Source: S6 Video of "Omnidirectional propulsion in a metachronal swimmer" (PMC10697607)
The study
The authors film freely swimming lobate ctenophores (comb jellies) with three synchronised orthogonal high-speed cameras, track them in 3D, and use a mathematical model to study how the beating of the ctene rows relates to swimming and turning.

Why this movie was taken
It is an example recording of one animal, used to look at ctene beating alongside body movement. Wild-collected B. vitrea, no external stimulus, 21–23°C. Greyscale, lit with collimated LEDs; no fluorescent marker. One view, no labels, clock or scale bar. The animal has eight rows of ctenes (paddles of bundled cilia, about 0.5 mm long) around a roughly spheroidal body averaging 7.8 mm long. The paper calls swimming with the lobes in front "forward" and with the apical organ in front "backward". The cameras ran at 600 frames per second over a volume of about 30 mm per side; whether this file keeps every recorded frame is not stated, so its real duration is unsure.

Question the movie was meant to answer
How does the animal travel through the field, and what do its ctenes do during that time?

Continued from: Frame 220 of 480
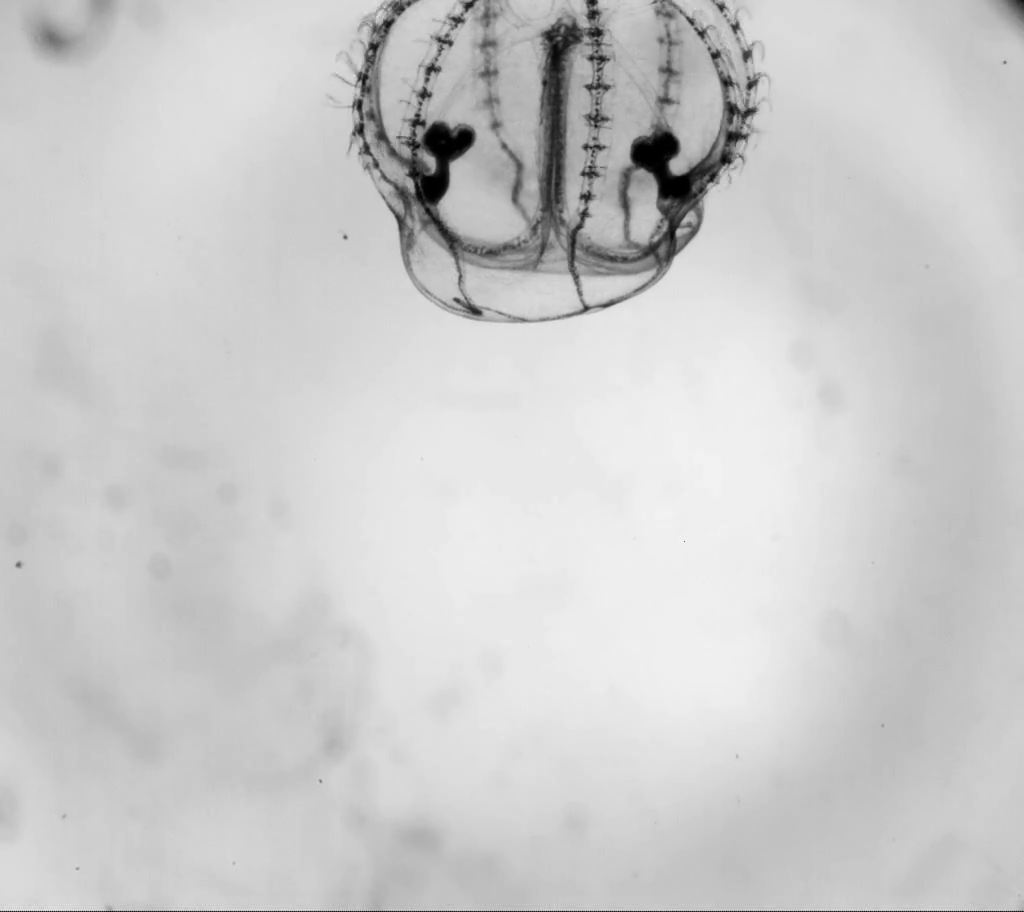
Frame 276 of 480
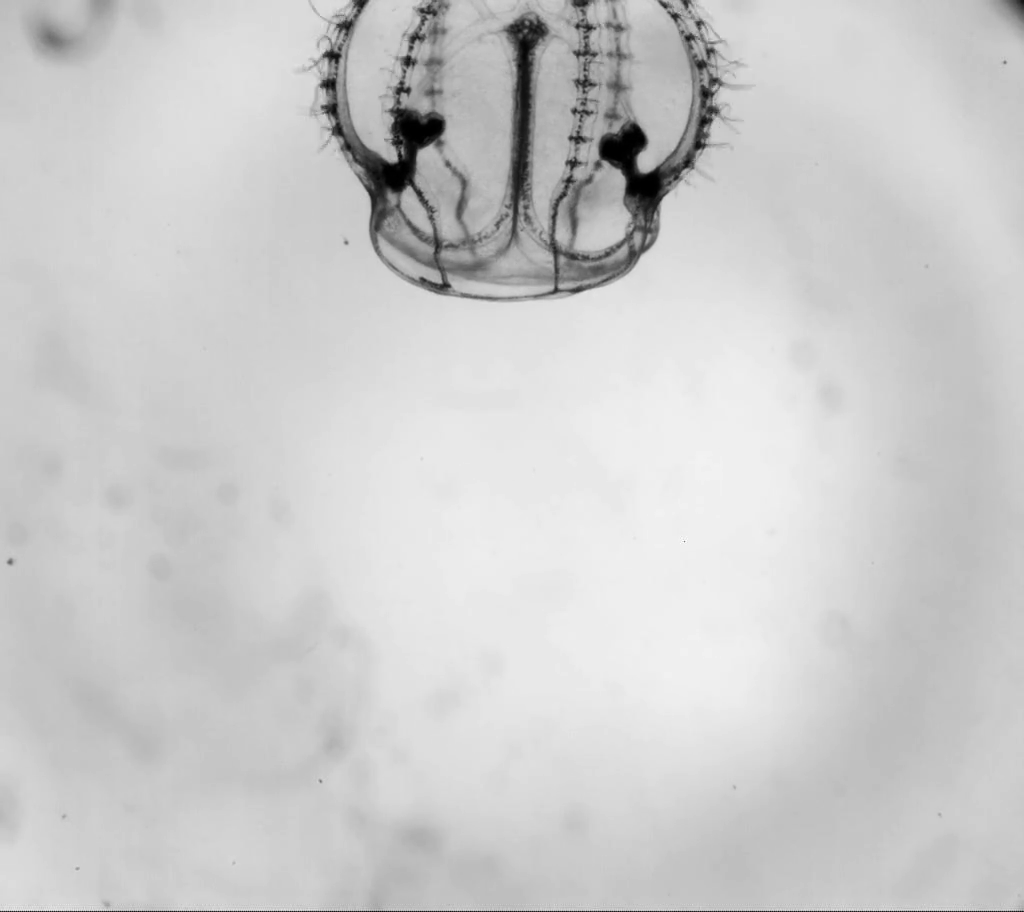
The ctenophore has nearly finished its in-view turn and is holding an upright heading. The line between the tentacle bulbs rotates only about 3°, mainly early on, and the pharynx changes angle by little more than a degree. The fast turn before this would have needed drag, probably helped by more even thrust among the rows, to stop it. The two flanks now beat at the same rate, about once every 3.6 frames, which fits a more even balance.

Rotation persists about other axes. The sharp row keeps moving from the pharynx toward the trailing flank while blurred far-side rows shift the other way, supporting the reversed roll. The lobe's overhang shrinks until the two lobe rims nearly coincide, suggesting out-of-plane tilt is easing, although slight lobe retraction could contribute.

Sideways drift falls to less than half its earlier rate per frame, with a slight apical-first gain. Yet ctenes on both flanks keep rowing, mostly hooking with their tips trailing toward the mouth and sweeping mouthward in power strokes. Such strokes should drive the animal apical-first, so their thrust is probably opposed by other rows, spent on rotation or travel along the viewing axis, or resisted by something at the unseen apical end.

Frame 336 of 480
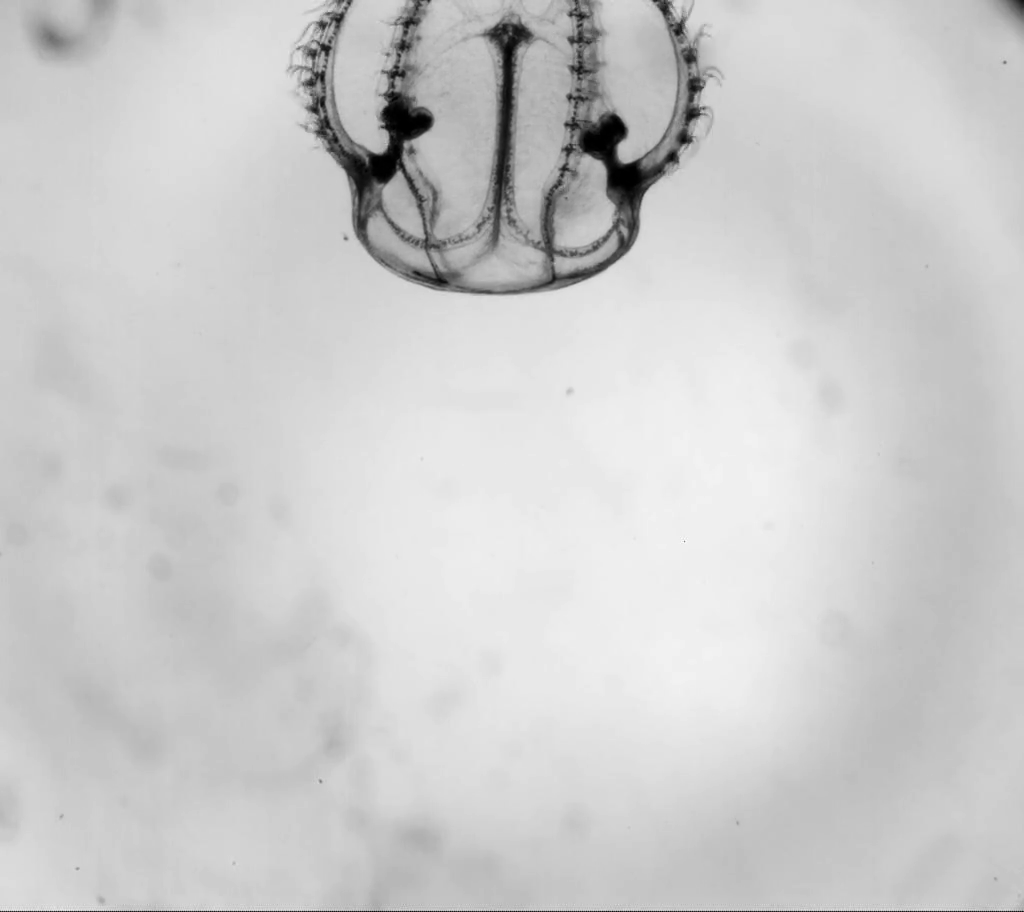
The ctenophore is close to hovering: it holds its heading and comes almost to rest sideways while its ctenes keep pumping water. The body creeps sideways by only about a twentieth of its length, at a slow, even pace, and the bulb line and pharynx barely change angle. Roll and tilt continue. Near-side and far-side rows and their canals slide toward each other until they nearly overlap, and the two lobe rims merge into one edge. The pharynx's upper end shifts orally while the bulbs shift slightly aborally, suggesting out-of-plane rotation.

Both flanks row mouthward at the same rate, about one beat every 3.6 frames. Trailing-flank ctenes reach out toward the apical end, sweep nearly straight to point mouthward, then return as hooks with their tips trailing toward the mouth, and leading-flank ctenes also recover in oral-tipped loops. A particle first seen over the oral region is carried straight out past the lobe rim, nearly half a body length, slowing as it goes, while distant particles barely move, as this pumping would produce. Yet there is almost no apical-first gain. Rows facing the camera may oppose the flanks, the animal may be moving along the viewing axis or supporting its own weight, or its unseen apical end may be held; one view cannot decide.

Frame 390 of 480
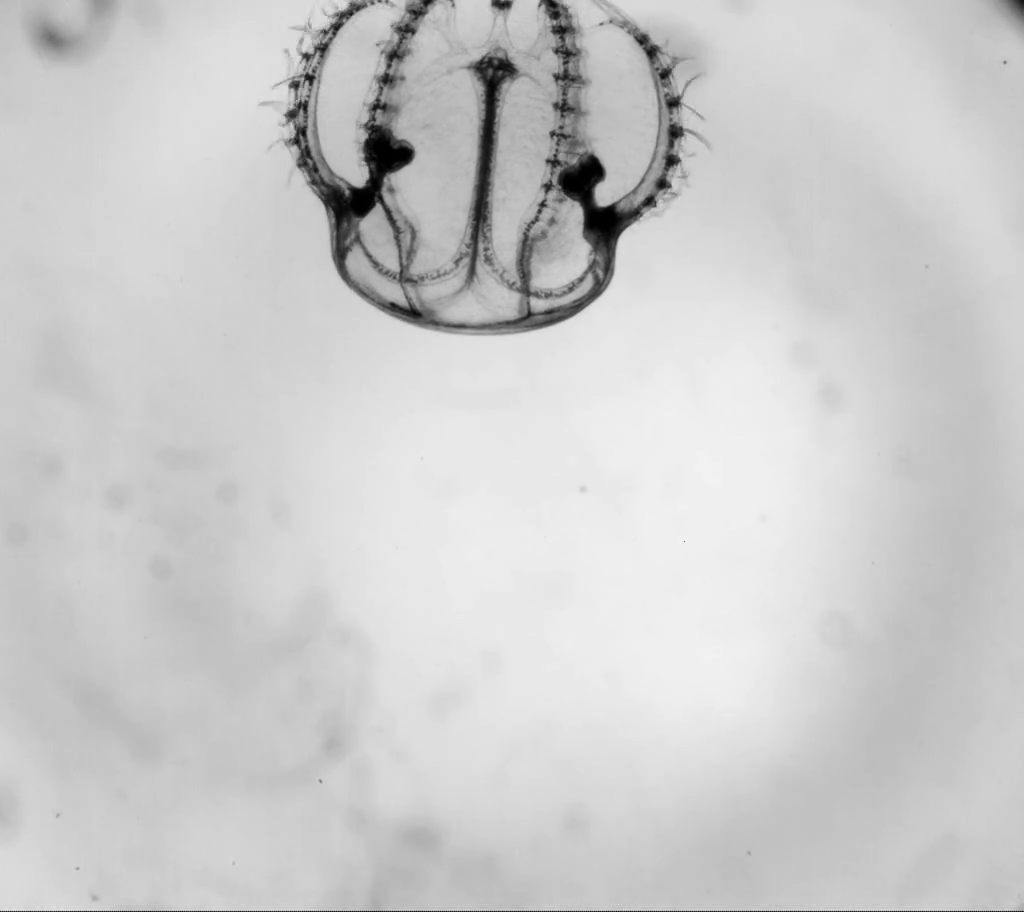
The ctenophore reverses its power strokes and begins swimming forward in the paper's sense, lobes first. Between about frames 345 and 365 the ctenes on both flanks flip their beat: early on, recovering paddles hook with their tips toward the mouth, but by the mid-360s they fold toward the mouth with their tips trailing toward the apical organ. Power strokes now sweep toward the apical organ, the usual direction for mouth-first ctenophore swimming. The beat itself never stops, so the change is one of stroke direction. Ciliary reversal of this kind is known in ctenophore comb plates, though the frames do not report the signal that triggers it.

The body responds at once but slowly. It advances about a tenth of a body length, barely moving at first and covering over a third of that distance in the last sixth of the interval, and the apical organ re-enters the view. The particle ahead of the lobes still moves away but at about half its initial speed, consistent with decay of the earlier mouthward jet.

The bulb line and pharynx both turn about 3°, swinging the lobes toward the leading flank. Stronger oral thrust from trailing-flank rows could explain this, and after the reversal that flank beats about 5% faster. The rows and bulbs keep nearly the same spacing, so roll has probably slowed.

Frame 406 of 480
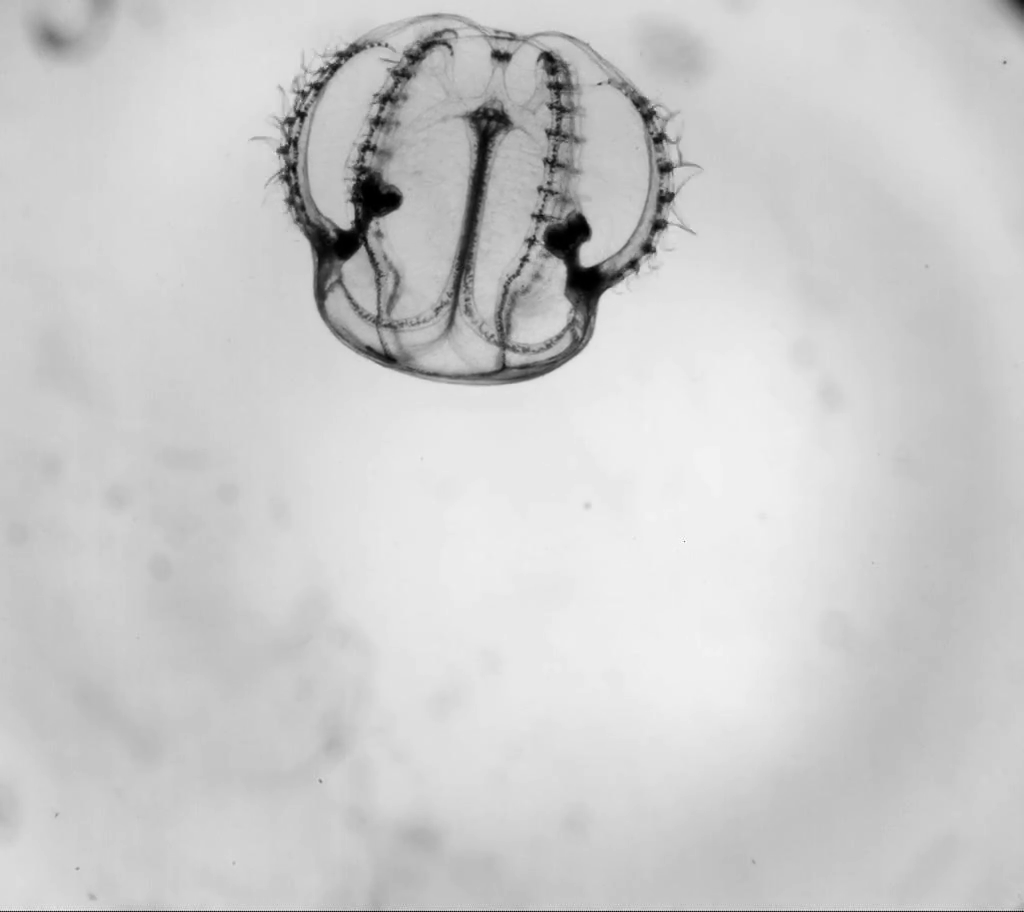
The ctenophore is now clearly swimming forward, lobes first, and still gaining speed. It covers about an eighth of its body length, roughly twice its per-frame speed at the end of the last interval, and the domed aboral end comes back into view around the recessed apical organ. Continued acceleration against rising drag needs a growing net oral push. The flank ctenes supply it: on both sides they recover folded toward the mouth with their tips trailing apically, so their power strokes sweep water toward the apical organ.

The turn quickens too. The bulb line and pharynx rotate about 3–5°, swinging the lobes further toward the leading flank, so the animal starts a curved path. Trailing-flank rows would have to push harder to cause this, yet their beat is no longer the faster one, so larger strokes or the rows facing the camera may be responsible. Row and bulb positions shift little relative to each other, so roll stays slow.

The particle ahead of the lobes drifts on at a steady, slower pace as the animal gains on it. Its motion could be residual jet or water pushed ahead by the body, so it no longer reports ctene strokes.

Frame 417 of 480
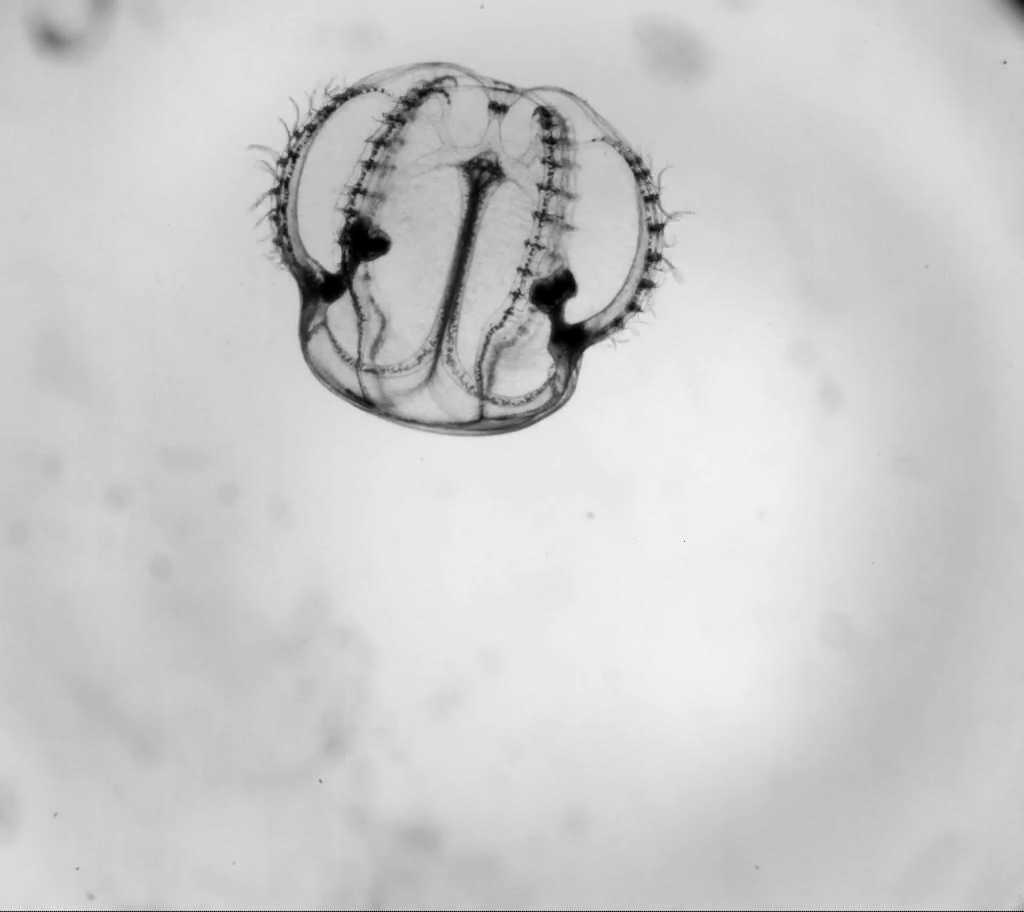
The ctenophore is still accelerating forward, lobes first. It gains about an eighth of its body length, nearly half again its average speed in the previous interval, and the pace rises modestly toward the end. Drag grows with speed, so the ctenes must still be adding net oral thrust, which is hard to explain by coasting.

Its travel now lies nearly along the pharynx axis, with little sideslip. The bulb line and the pharynx each turn about 3°, carrying the lobes toward the leading flank, so the path continues to curve. Roll stays slow.

Ctenes on both flanks share one stroke direction. They reach out nearly straight while sweeping toward the apical organ, then return mouthward as tight hooks with their tips trailing apically. All the rows seen in profile therefore drive the animal lobes first. The turn does not come from a faster trailing flank: that side beats about once every 4.0 frames, the leading flank about once every 3.85. Larger strokes on the trailing flank, or rows facing the camera, are the remaining candidates for the steering torque.

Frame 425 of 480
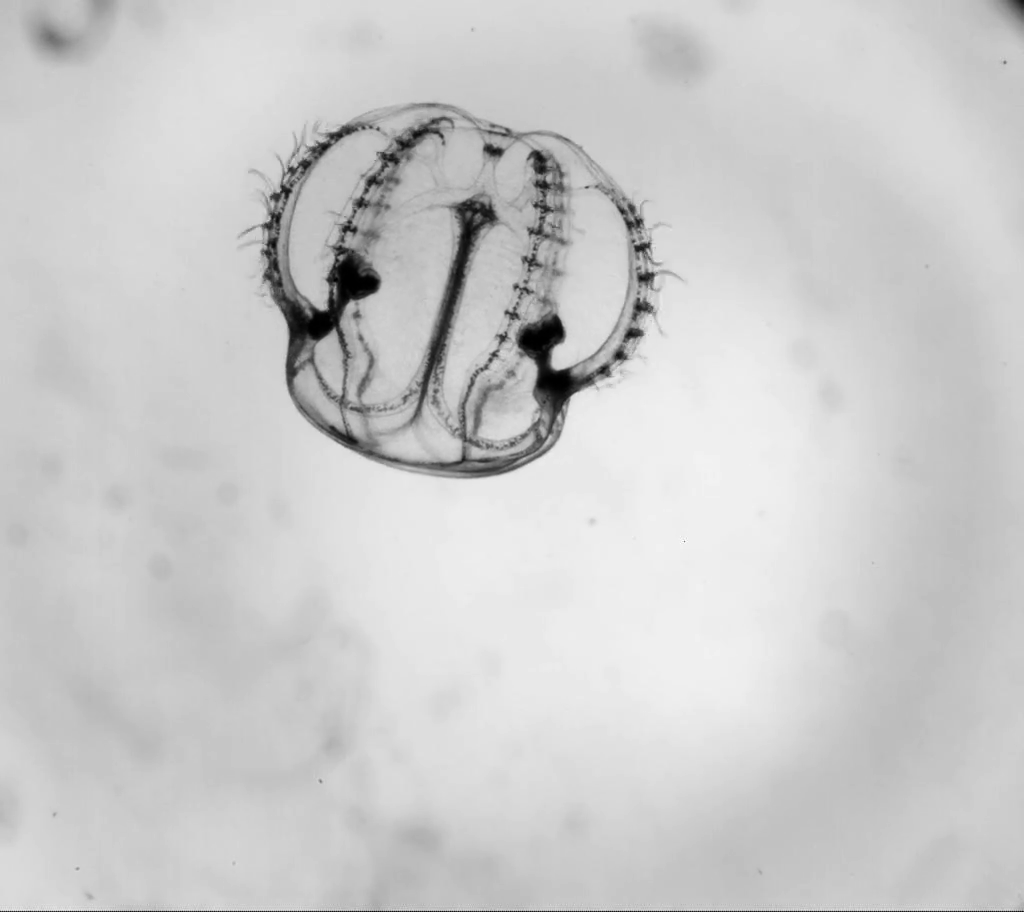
The ctenophore is still swimming forward, lobes first, and its rows are cycling regularly. It covers about a ninth of a body length, averaging roughly a sixth faster than before, and it keeps gaining speed within the interval, so thrust still exceeds drag. Travel stays along the pharynx axis. The pharynx and bulb line both turn about 2°, carrying the lobes further toward the leading flank, and their agreement favors real in-view steering.

On the leading flank, ctenes lie folded toward the mouth, stand outstretched two frames later, point toward the apical organ one frame after that, and fold again: an aboral power stroke about every four frames. Beats pass from the apical end toward the mouth, opposite to the power stroke as in other ctenophores [PMC7576154], whereas before the reversal this flank's wave ran the other way. The leading flank beats slightly faster than the trailing one, so beat rate alone cannot explain a turn toward the leading side.

At 600 frames per second, four frames would mean 150 Hz, well above known ctene beating (about 40 Hz at most in one ctenophore study [PMC10272528]), so this file omits recorded frames. A companion recording from the study advances at about 120 frames per second; at that rate the beat would be close to 30 Hz.

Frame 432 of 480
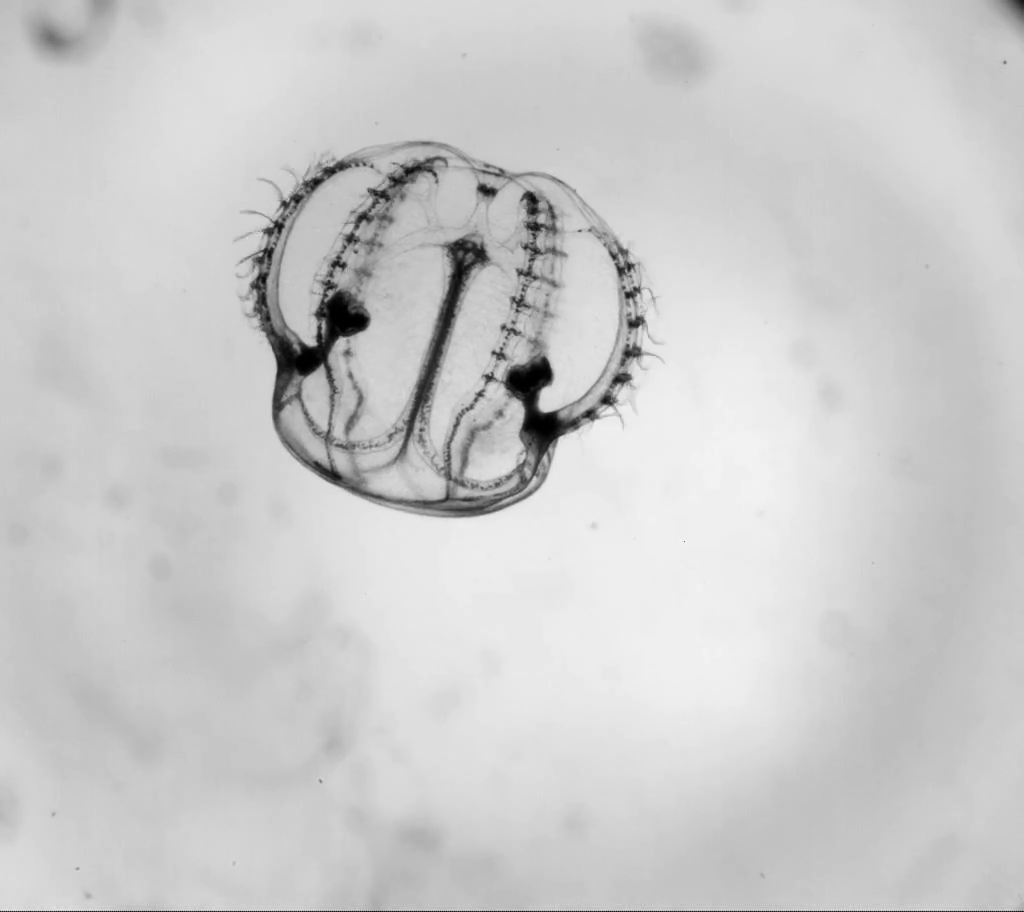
The ctenophore holds a smooth forward swim, lobes first, and is still gaining speed gently. It covers about a tenth of a body length, nearly a tenth faster per frame than before, and travels close to the pharynx axis. Oral thrust therefore still slightly exceeds drag.

Its turn continues, more gently: the pharynx and bulb line each rotate about 1.5°, carrying the lobes toward the leading flank. Bulb spacing hardly changes, so roll stays slow. Some imbalance in thrust among rows must persist, as drag would damp an undriven turn, but it is not a faster trailing flank, since that side still beats slightly more slowly.

The ctenes on both flanks again return to similar splayed and hooked postures about every four frames, with hooks trailing toward the apical organ, so the aboral power strokes continue.

The particle ahead of the lobes now barely moves, so the earlier mouthward jet has largely decayed. A speck behind the apical organ appears to follow more slowly than the body, perhaps in water drawn along by it.

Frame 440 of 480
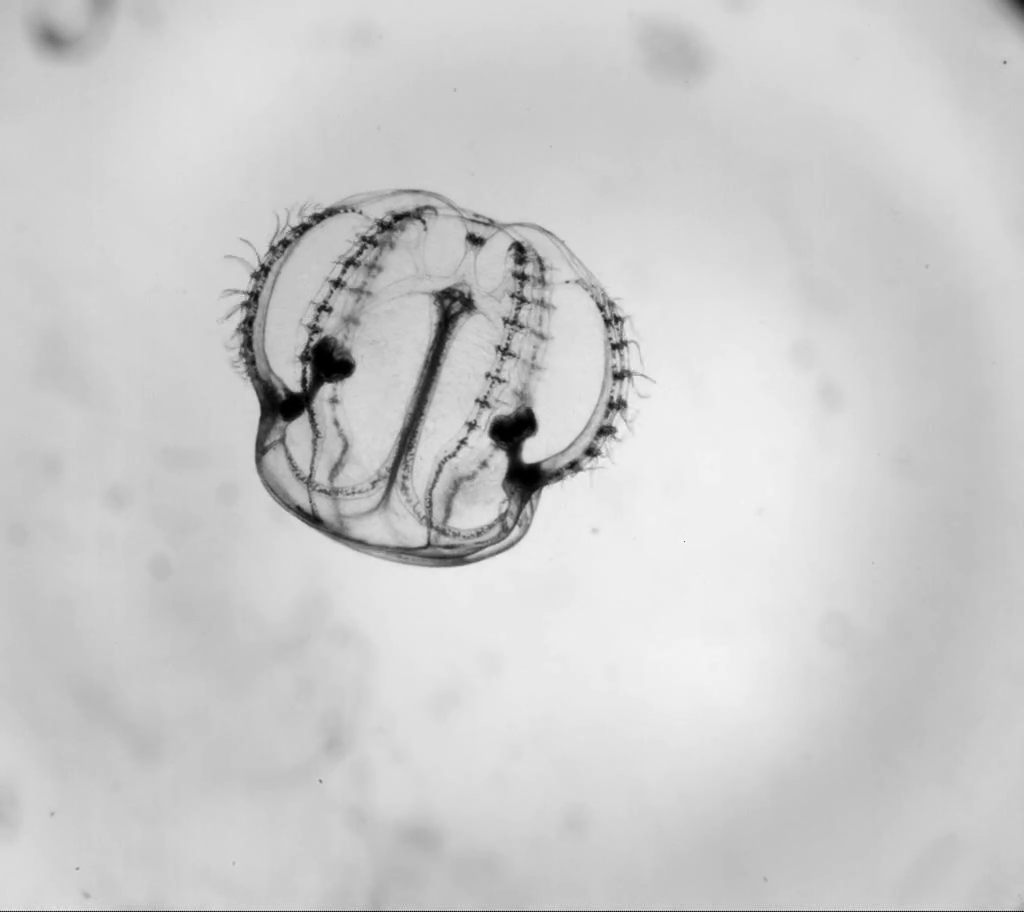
The ctenophore swims lobes first on a straightening course as its turn fades. The pharynx and bulb line rotate by just over a degree, at a somewhat slower rate than in the previous interval, so the turning torque across the rows is probably weakening while drag damps the spin. Nearly constant spacing among bulbs and rows shows that roll is also minimal.

It covers about an eighth of its body length, almost exactly along the pharynx axis, and is again nearly a tenth faster per frame. Oral thrust therefore still runs slightly ahead of drag. Both flanks keep the roughly four-frame cycle of outstretched and curled ctenes, the trailing flank a little slower than the leading one. Straightening may thus come from stroke amplitude or less visible rows rather than from a change in flank rhythm.

The speck behind the apical organ follows at about 70% of body speed while distant particles barely move, supporting water drawn along behind the body.

